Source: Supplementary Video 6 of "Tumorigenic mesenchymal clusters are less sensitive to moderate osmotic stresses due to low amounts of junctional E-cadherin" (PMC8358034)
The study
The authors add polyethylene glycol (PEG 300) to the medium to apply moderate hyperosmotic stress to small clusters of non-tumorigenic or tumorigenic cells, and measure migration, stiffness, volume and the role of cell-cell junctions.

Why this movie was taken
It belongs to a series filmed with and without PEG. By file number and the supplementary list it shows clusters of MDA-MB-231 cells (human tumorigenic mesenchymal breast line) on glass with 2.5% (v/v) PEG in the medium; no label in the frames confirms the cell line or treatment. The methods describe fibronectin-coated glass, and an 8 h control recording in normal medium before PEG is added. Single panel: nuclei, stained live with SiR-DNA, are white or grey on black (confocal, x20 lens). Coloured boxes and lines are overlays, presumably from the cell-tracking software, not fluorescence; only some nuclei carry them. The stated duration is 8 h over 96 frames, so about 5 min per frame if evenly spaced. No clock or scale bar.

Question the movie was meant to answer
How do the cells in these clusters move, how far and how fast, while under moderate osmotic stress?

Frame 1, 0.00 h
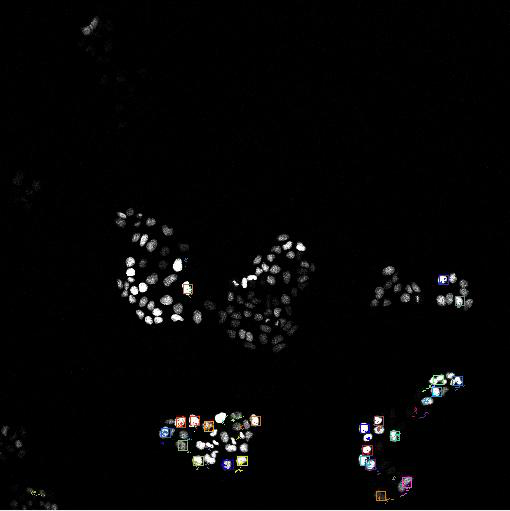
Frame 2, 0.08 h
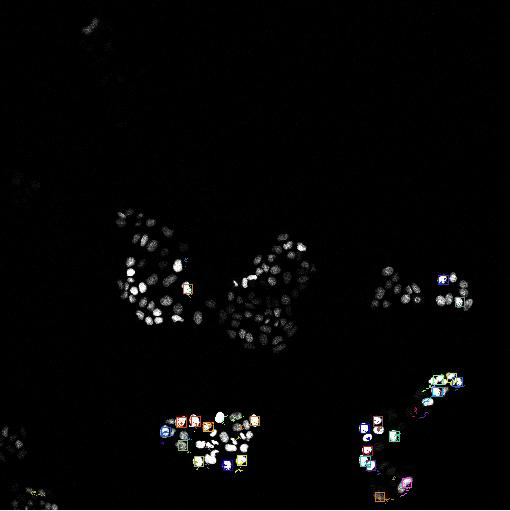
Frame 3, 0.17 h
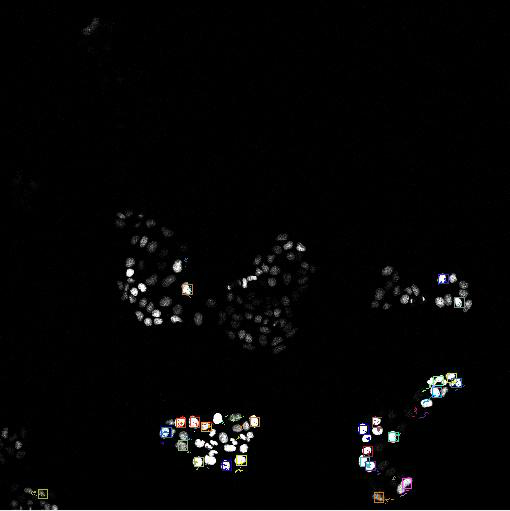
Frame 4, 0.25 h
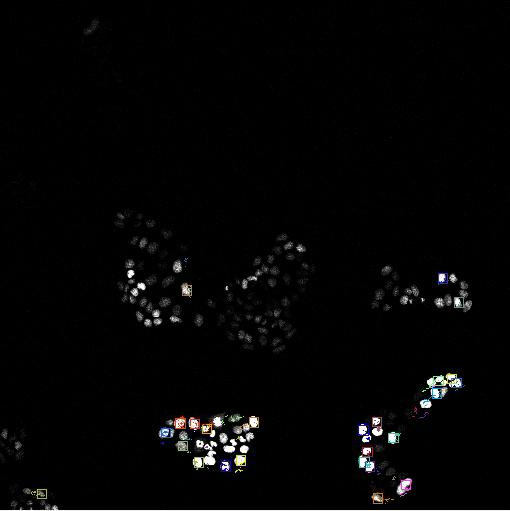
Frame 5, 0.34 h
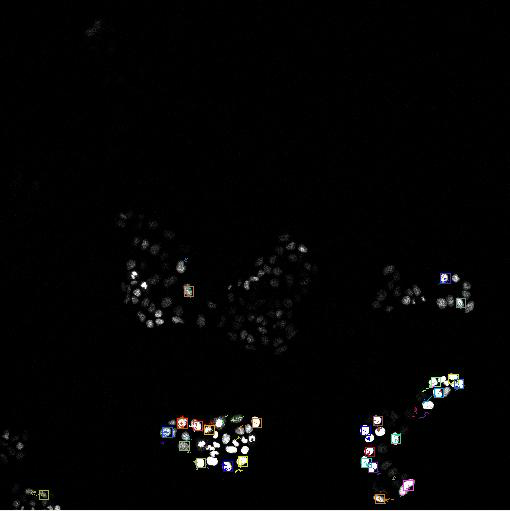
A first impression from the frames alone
The recording behaves like a cohesive epithelium, and the same file is posted for two cell lines. Known from the supplementary files as recorded in my notes: this recording is identical to Video 2, described as MDCK in PEG. Seen: islands are flat and evenly packed, neighbours are largely kept for 8 h, and no readable island scatters. Inference: this fits MDCK better than MDA-MB-231, but PEG restraining scatter in MDA-MB-231 cannot be excluded. The comparison between tumorigenic and non-tumorigenic clusters depends on which is right.

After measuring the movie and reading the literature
One movie posted for two cell lines
The video captioned as breast cancer cells under osmotic stress is, in all 96 frames, the same recording as the video captioned as dog kidney cells under that stress, so at least one caption is wrong; the few cells that can be followed look more like the kidney cells, but this is not proof.

What cannot be settled comes first. Nothing in the files identifies the cells: no marker, no label, no metadata. My movement comparison failed its calibration: the MCF-10A pair gave PEG/control ratios of 0.93 and 0.85, where the paper plots about 0.52 and 0.70. And "cohesive over the whole field" is not measurable, since 20 of 23 usable tracks lie in two lower islands and 1 in the large upper ones, which fade within about an hour.

What is certain is the duplication. All 96 of 96 frames of Video 6 equal those of Video 2, tracking marks included. Among the 15 pairs of Videos 1-6 this is the only pair that shares any frame. The captions name MDA-MB-231 and MDCK, so at least one is wrong. Text, supplement and Figs 1-5 do not mention it.

In the boxed cells movement is low: 23 of 23 tracks move less in 2 h than the median cell of any of the four other recordings. Pairs of neighbours that part by more than 5 px number 2 of 25 here, 48 of 73 in the MDA-MB-231 control and 8 of 23 in the MDCK control, but also only 1 of 16 in the MCF-10A control, so neighbour keeping does not single out MDCK. The gap to the MDA-MB-231 control persists in the last third (2.0 against 7.5 px per hour), so its early spreading from a ball is not the whole cause. The faint outline of the upper islands is unchanged at 8 h.

The ratios to the controls, 0.43 in distance for MDCK and 0.32 for MDA-MB-231, sit near the plotted MDCK value (about 0.41) and far from the MDA-MB-231 value (about 0.84). Nuclear size points the other way, and more steps are exactly zero here than in the controls (21% against 15%), so boxes stuck on faded nuclei may add to the stillness. I put MDCK at about 0.65; MDA-MB-231 and a third sample remain open.

The cause of the duplication is untested. Other legend slips (Figs 3 and 5) make a clerical mix-up plausible, and the nearest paper opened regards such simple duplicates as most likely honest errors.

The graphs rest on many experiments and are not refuted. If Video 2 is right, no MDA-MB-231 + PEG movie has been posted among Videos 1-6. This is a record error to raise with the authors. Slowing of MDCK by PEG is already plotted in Fig 4D,E.

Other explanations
1) MDA-MB-231 + PEG is right and Video 2 is the wrong copy (about 0.15). For: nuclear area like Video 5; a single field can stray from the average, as the MCF-10A pair shows. Against: 23 of 23 tracks below the Video 5 median; ratio far below the plotted values.
2) Neither caption is right, e.g. MCF-7 + PEG (about 0.2 for any other sample). For: MCF-7 is slowed by PEG in Fig 4D,E and has no movie. Against: no positive evidence. MCF-10A is less likely: nuclei 106-134 px against 41 px in area, though zoom may differ.
3) The tool served one file twice (below 0.02). Against: Videos 1, 3, 4 and 5, opened by the same route, are all distinct. The original AVI containers were not available for hashing.
4) Cohesion is exaggerated by fading and by which cells were boxed. True for the upper islands (1 of 23 tracks). Not excluded for the whole field.
5) Boxes rest on faded nuclei. 21% of steps are exactly zero in main, 15% in Videos 1 and 5, 14% in Video 4 and 8% in Video 3, so some inflation of immobility is possible; the unchanged island outline argues against it as the sole cause.

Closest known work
PMC4941872 (opened, passages; Bik et al. 2016) is the nearest: it defines simple duplication, one image standing for two conditions in one paper, and judges it most likely honest error (230 of 782 problematic papers). Same kind; differs in being still figures, not movies. Left as new: only that this particular pair of files is one recording.
PMC8358034 (source, opened): same recording; says nothing of the duplicate.
PMC4049640 (opened, passages): tracking of MCF-10A, MCF-7 and MDA-MB-231; MDA-MB-231 cells often interchange places with neighbours. No PEG, phase contrast.
No correction found, PubMed Central only.

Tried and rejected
Cross-correlation to find the main field in Videos 1, 4 or 5: best 0.50 (last main frame, first Video 5 frame), no shared field by eye. Raw step speed: dominated by box jitter (main/Video 1 0.81/0.90 px per frame), replaced by smoothed speed. Nuclear size as a cell-line marker: points to Video 5 if anything, poorly measured. Short-term neighbour retention: no difference from MCF-10A. Ratio method calibrated on MCF-10A: failed. Track fragmentation as inflation of n: 0 possible fragment pairs found in each movie by a position test, which may miss moving cells. Only boxes visible for at least 20 frames were used, and hand-checked tracks are lacking. Videos 7 and 8 not opened.

